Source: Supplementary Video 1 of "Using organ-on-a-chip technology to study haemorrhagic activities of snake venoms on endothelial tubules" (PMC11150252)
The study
The authors grow human endothelial cells (HUVEC) as perfusable tubules against a collagen-I gel in a three-lane microfluidic plate, add venom from one of four snake species, and assess barrier function, viability and morphology.

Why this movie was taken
It belongs to the live imaging of tubules exposed to a high venom dose (100 µg/mL), done to follow changes at the level of cells. The text cites it when describing Echis ocellatus (West African carpet viper) venom; the frames carry no label, so the venom is inferred. Calcein-AM (green) marks live cells with intact membranes, a live actin probe (SPY650-FastAct) is white, and propidium iodide (red) marks nuclei of cells whose membrane has become permeable. Single panel, single confocal slice. The methods give one image every 10 s for 300 s; no clock or scale bar is visible in the frames supplied, and the exact time span of this file is unsure.

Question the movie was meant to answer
Do the shape of the tubule, its cells and their membrane integrity change during venom exposure, and if so how, where and when?

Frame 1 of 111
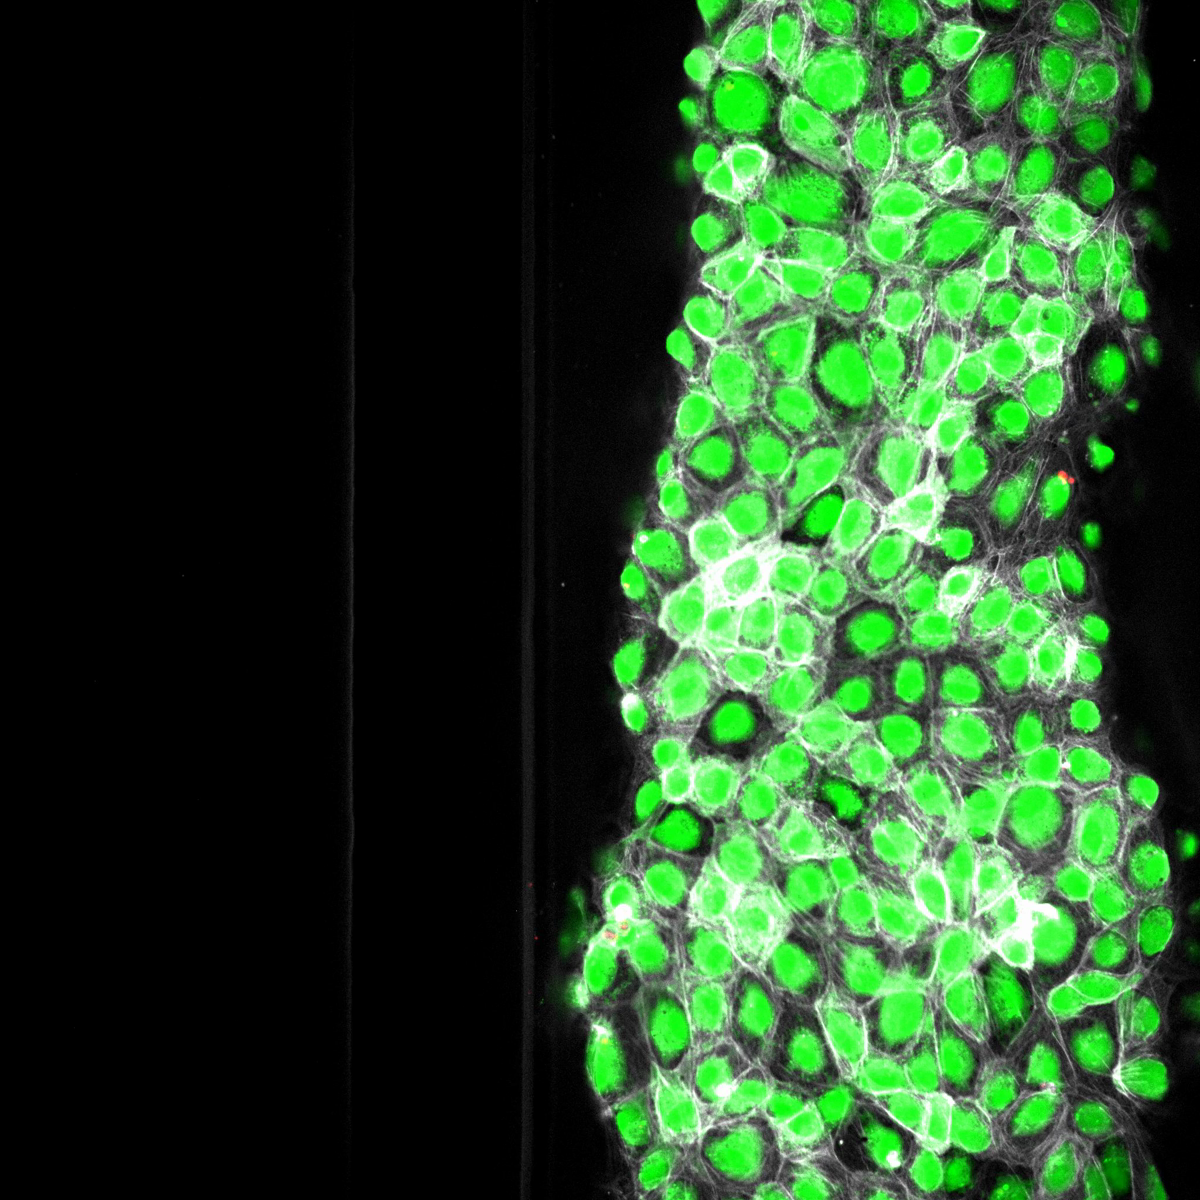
This is a tubule of human endothelial cells, cultured as a monolayer around a perfusable lumen and against collagen-I gel. The confocal slice cuts through one face of it. In a healthy vessel lining, cell-cell junctions coupled to cortical actin hold neighbours together, while integrins anchor stress fibres to the matrix beneath; together these balance the cells' own contractile tension and keep the barrier closed. Venom could break this system in two ways: by permeabilising membranes, which would release calcein and admit propidium iodide, or by cutting the matrix and adhesions, which would let living cells retract. *Echis* venom, the inferred one here, is known to be rich in matrix-degrading metalloproteinases, so the second route is plausible.

At this point nearly all cells retain calcein, so their esterases work and their membranes are intact. Propidium iodide marks only a few small specks, probably fragments of earlier dead cells. The sheet is still continuous: actin fibres span the thin cell margins between thicker, calcein-filled cell bodies, and some clusters carry dense cortical actin, perhaps under higher tension. The tubule's edges are uneven and its width varies, with some rounded cells at the border. Early retraction could explain this, but without a pre-venom frame it may simply be the starting shape.

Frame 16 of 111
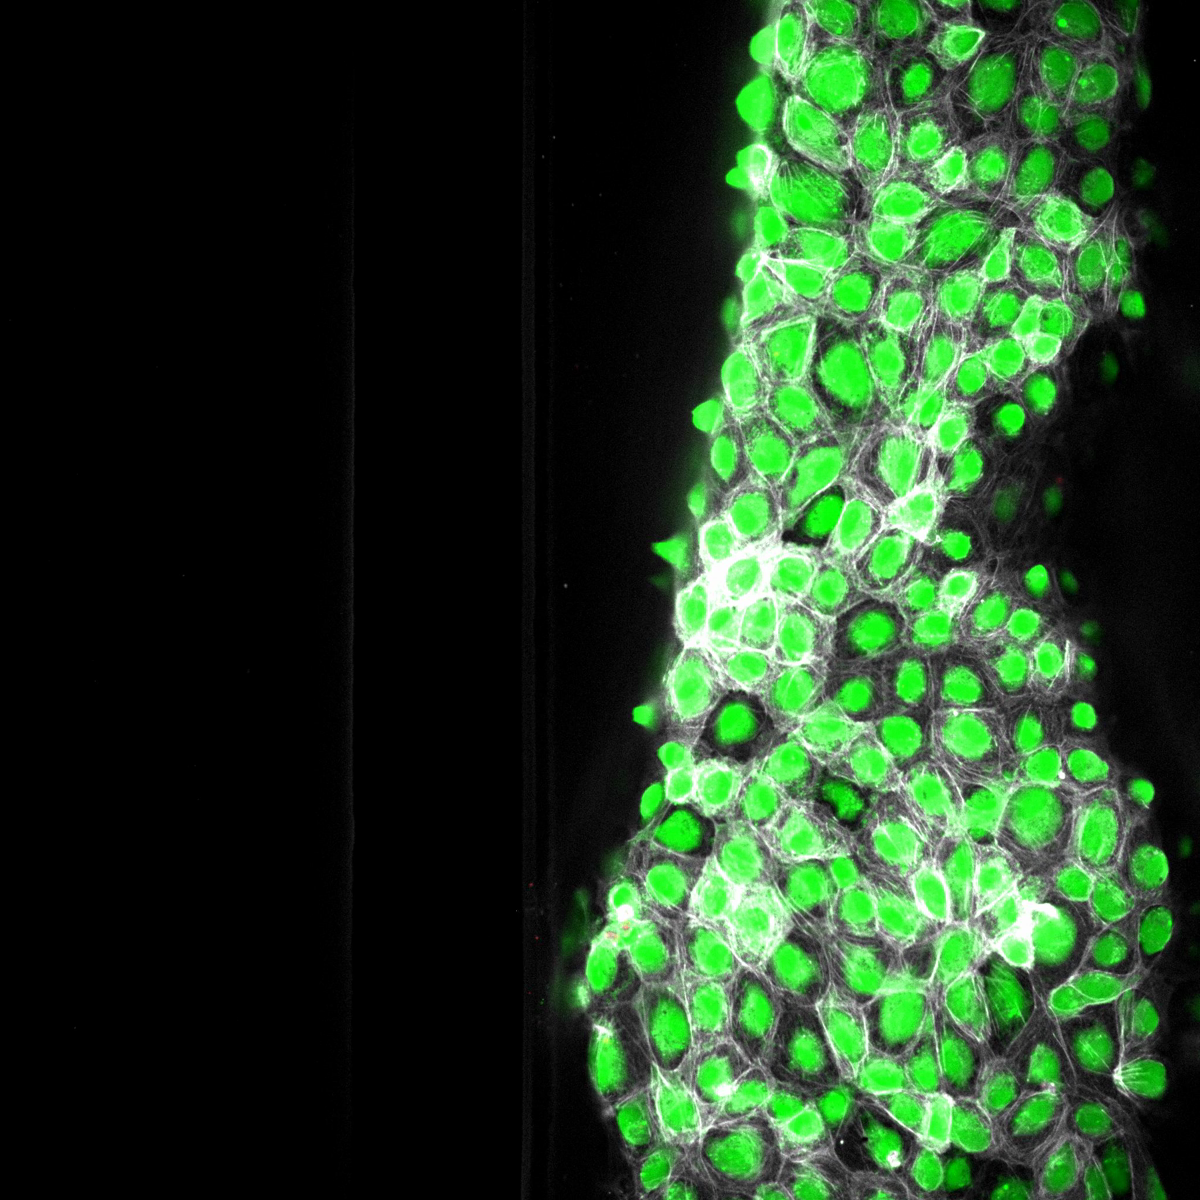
The living endothelial sheet has begun to draw in from both margins while its middle holds. Along the upper left flank, the retreat is under way from the first new images and advances in similar steps, as border cells tilt into narrow, pointed profiles or slip out of the slice; cells further in keep their places and neighbours. The opposite flank folds inward at mid-height over the same period, where calcein, actin and a propidium-iodide speck fade together; that fits a wall leaving the focal plane better than dye leaking from cells. By the end of the interval the left retreat has spread down to mid-height, but the lower tubule barely moves, which argues against general focus drift.

Calcein also dims by about a quarter in flat interior cells that do not move, and actin dims less. Bleaching could explain this; slight dye loss is not excluded.

No new propidium-iodide-positive nuclei appear, so detachment is preceding any detectable propidium entry. Probably the edges are losing their hold on matrix, perhaps through venom metalloproteinases, and existing actomyosin tension pulls the still-joined cells inward. Increased contractility alone could look similar. The deepening indentation supports early retraction as part of the initial uneven outline.

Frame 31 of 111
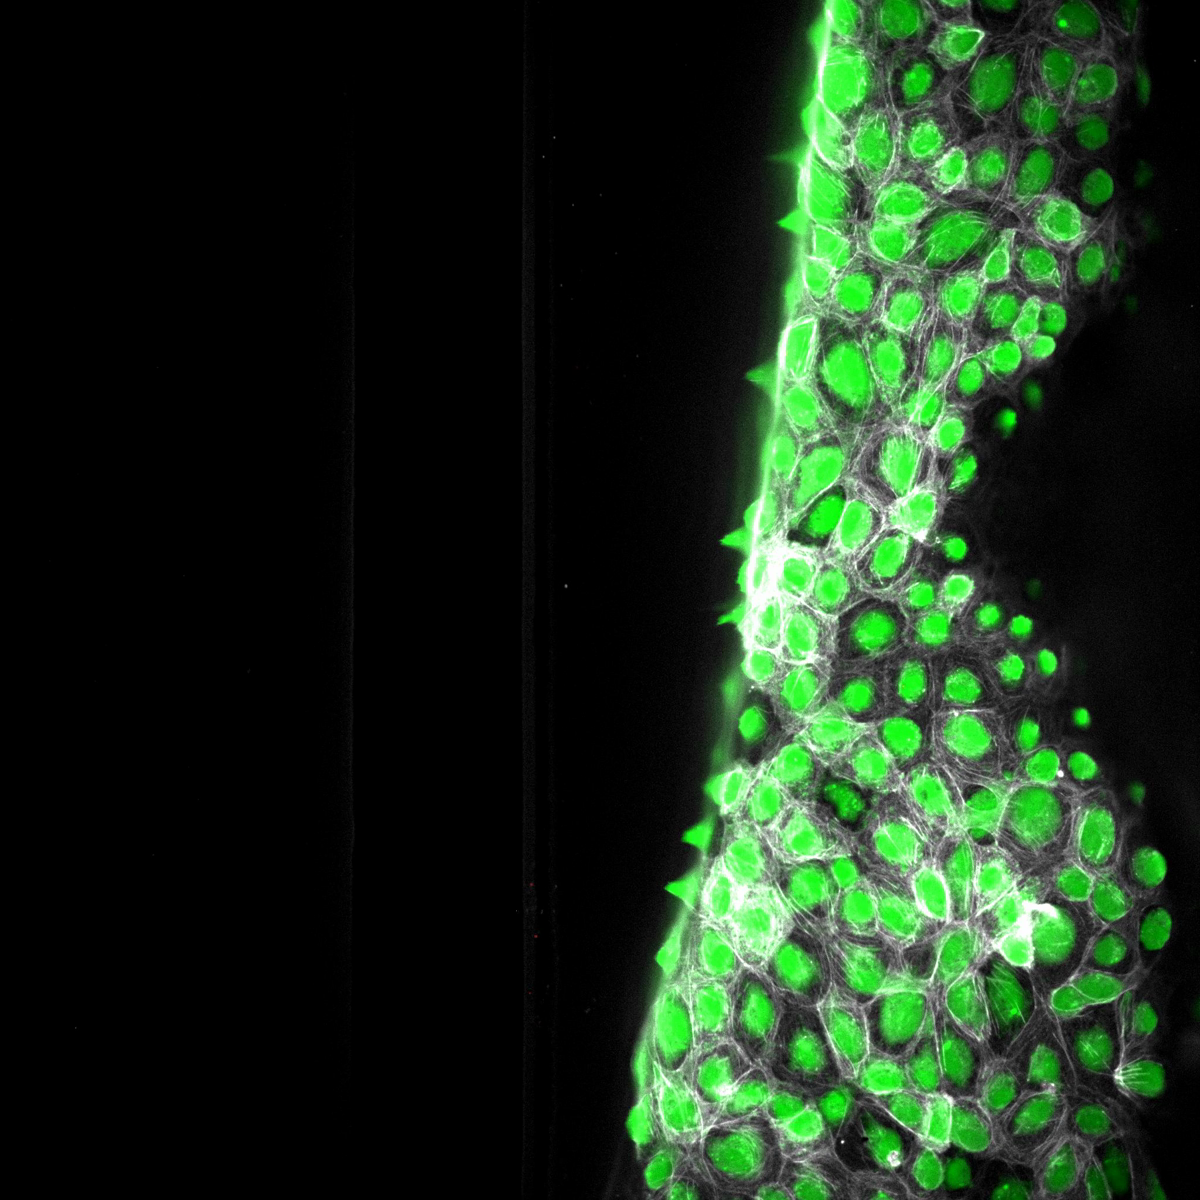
The endothelial wall is now peeling inward along its whole left flank as a connected sheet, with the retreat spreading downward stretch by stretch. The upper flank keeps the pace it already had, mid-height follows, and the lower bulge, nearly still before, joins in the second half and flattens. Border cells turn edge-on and leave the slice in sequence; even the actin-dense cluster loses its outer members, while cells just inside keep their shapes and neighbours. This argues for a wall folding away from its support rather than uniform contraction, which would crowd the interior cells.

One border cell on the upper flank draws out a thin tether: its tip stays nearly fixed while its body is carried inward, and by frame 31 the tether has faded. This looks like a retraction fibre on a last adhesion. The new margin is a nearly straight rim carrying peaked cell bodies, consistent with junctions holding neighbours in a line under tension. Its brighter actin may simply reflect viewing the sheet edge-on. On the opposite flank, the indentation widens as cells leave the plane.

Calcein in seated interior cells is now about half its starting level, through bleaching or partial dye loss, but no new propidium-iodide-positive nuclei appear. Matrix or adhesion loss still fits best, though its molecular cause is not visible here.

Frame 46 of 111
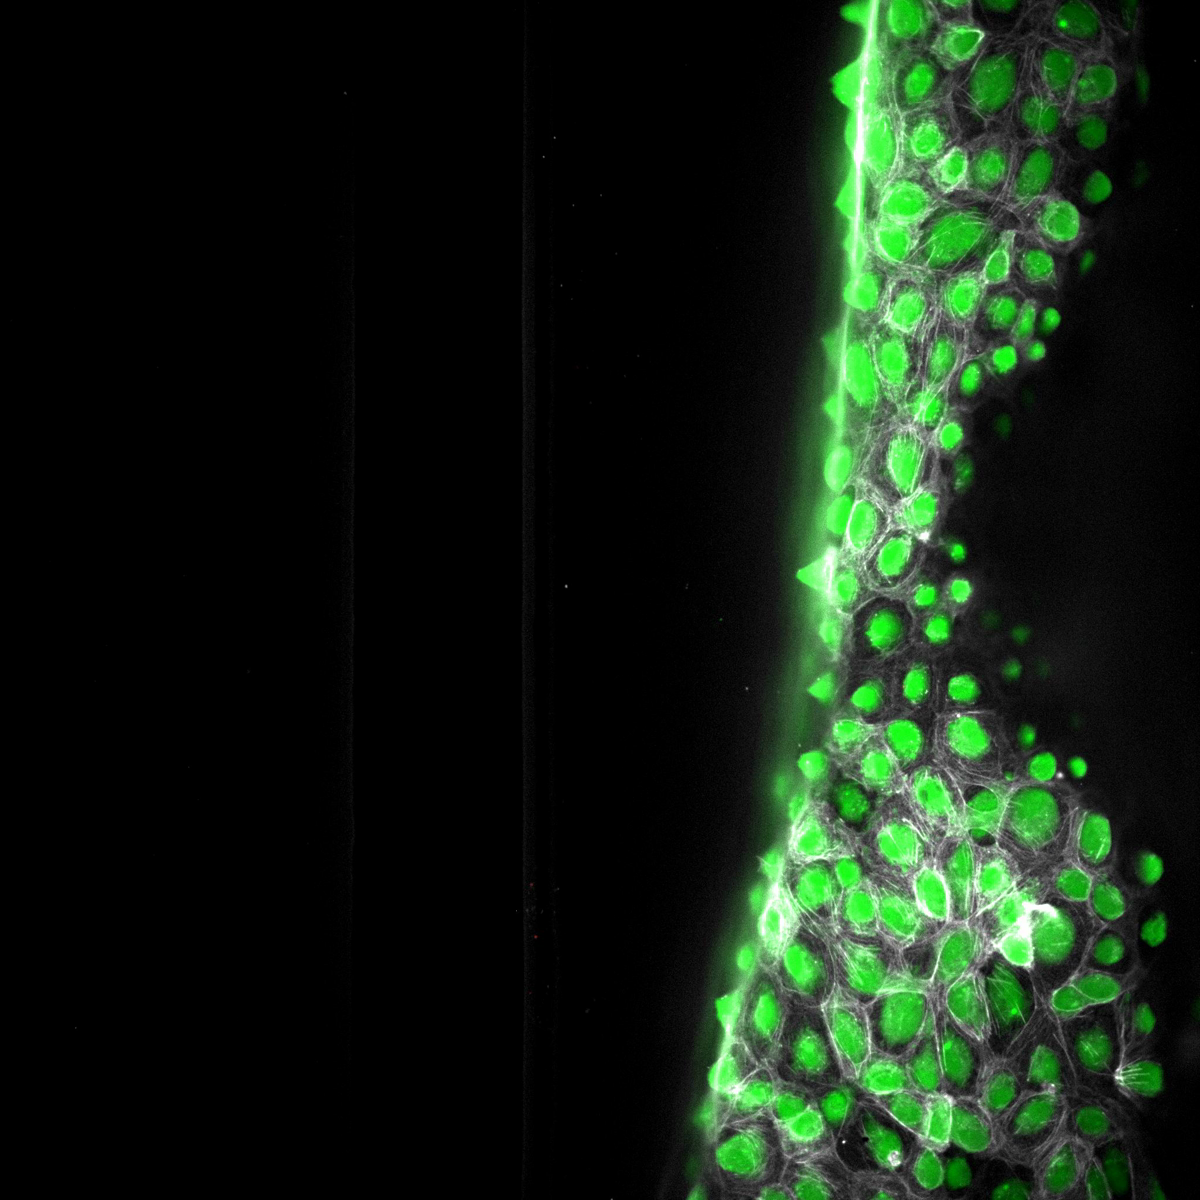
The left wall keeps peeling away as a joined sheet, and the lower bulge now withdraws along with the waist. The margin moves inward by similar amounts from image to image, without a pause or jump, as expected if attachments fail one after another under sustained tension. The retreat reaches both actin-dense clusters: most of the upper one turns edge-on and leaves the slice, and the lower one is compressed into the rim. One or two rows inward, cells barely shift and keep their actin fibres, so the sheet still seems to be folding rather than contracting throughout.

Outside the rim, a broader blurred calcein haze probably comes from displaced wall cells lying out of focus. If so, they remain alive, which strengthens detachment over dye leakage. On the opposite flank, cells in the indentation dim one after another from the edge inward, so the waist narrows from both sides. No new propidium-iodide-positive nuclei appear.

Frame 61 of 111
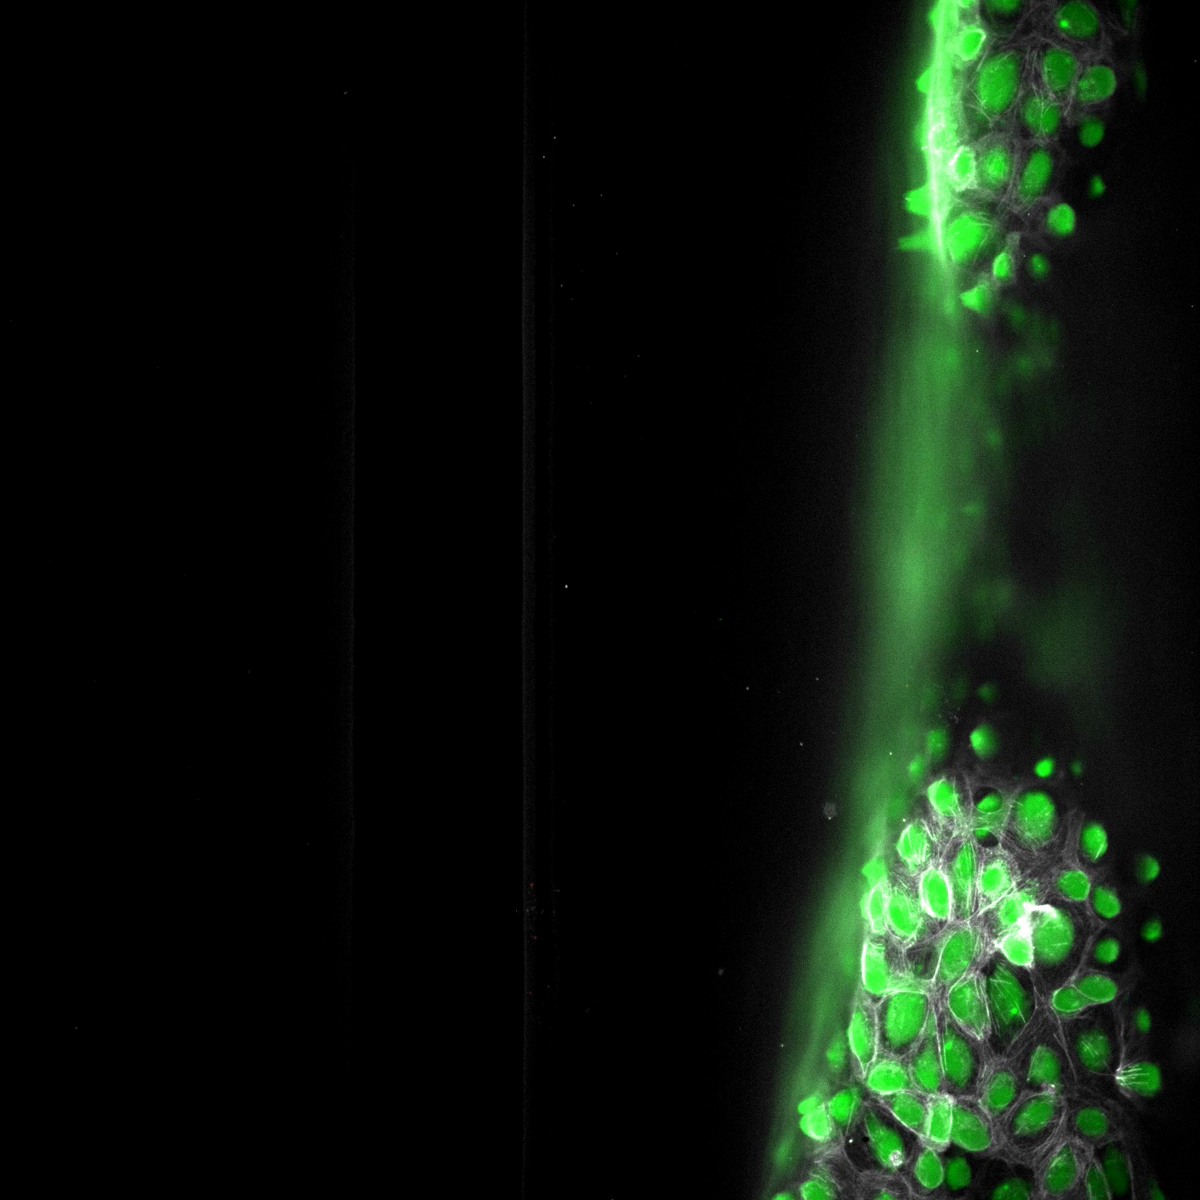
The endothelial tubule has now collapsed out of the slice at its waist, leaving two islands of in-plane wall. The inward movement from both flanks meets there, and most of the waist's cells leave in the middle of the interval, about frames 49 to 58. The outer margin also speeds up along the whole tubule then, so the loss of hold is no longer only local. Waist cells hardly slide sideways. Their thin, actin-rich margins fade first, while the thicker cell bodies persist as shrinking calcein caps before vanishing. That sequence fits a wall moving away from the focal plane, probably as its grip on the matrix fails, rather than cells dying in place. Small immobile particles come into sharp view where wall had been, so the slice still lies at the plane the wall has left.

A blurred calcein band still bridges the islands, so the displaced wall probably remains alive and continuous; the gap does not demonstrate a rupture. The left rim keeps retreating along both islands, while their interior and right-hand cells largely hold position and keep their actin fibres, so the loss of support is uneven. No new propidium-iodide-positive nuclei appear among cells in view, though out-of-focus cells are harder to judge.

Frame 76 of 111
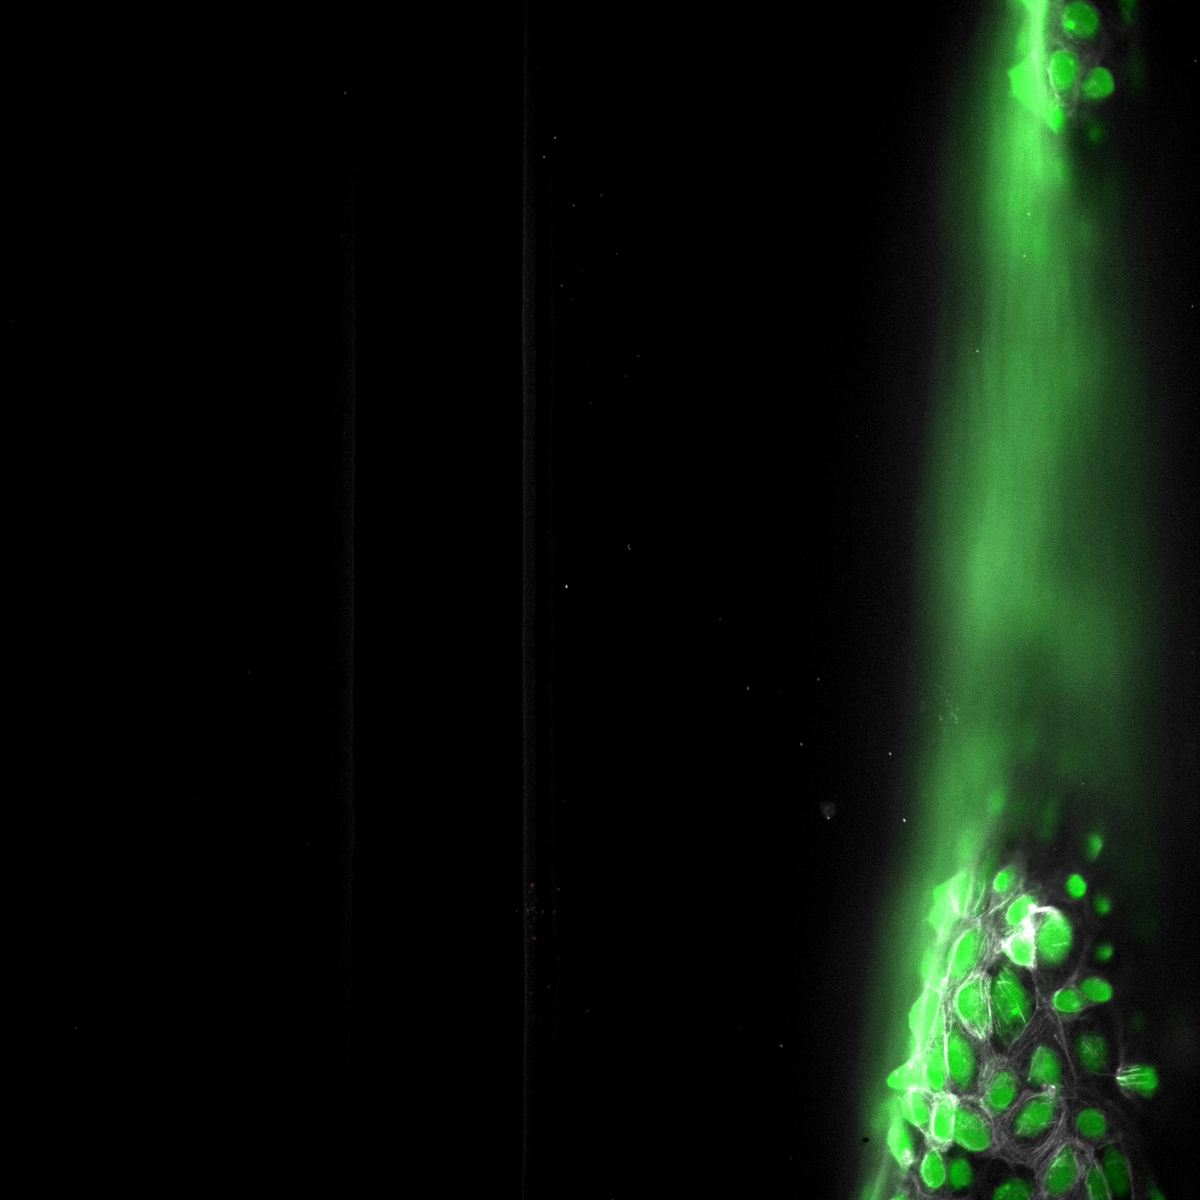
The endothelial wall is peeling off its remaining support, with single points of attachment holding and then giving way. Along the upper island's left rim, several neighbouring cells draw out thin outward tethers; the clearest keeps its tip almost fixed while the cell body is pulled inward. The tether lengthens, then fades within an image or two as the rim passes. Like the one on the upper flank earlier, it looks like a retraction fibre on a last matrix adhesion, and favours lost anchorage under existing tension over shrinkage alone.

The retreat stays brisk through most of the interval and eases toward its end, by which time the upper island has lost about three-quarters of its in-plane area and the lower one about a third, from its tip and left rows. The lower island's interior and right-hand cells, including the actin-bright pair, keep their places and fibres, so they probably remain anchored. Background specks stay sharp and fixed, arguing against focus drift.

The out-of-focus calcein band shifts inward, broadens and brightens, as expected if living wall cells are gathering off-plane. No new propidium-iodide-positive nuclei appear, so detachment still precedes detectable membrane failure.

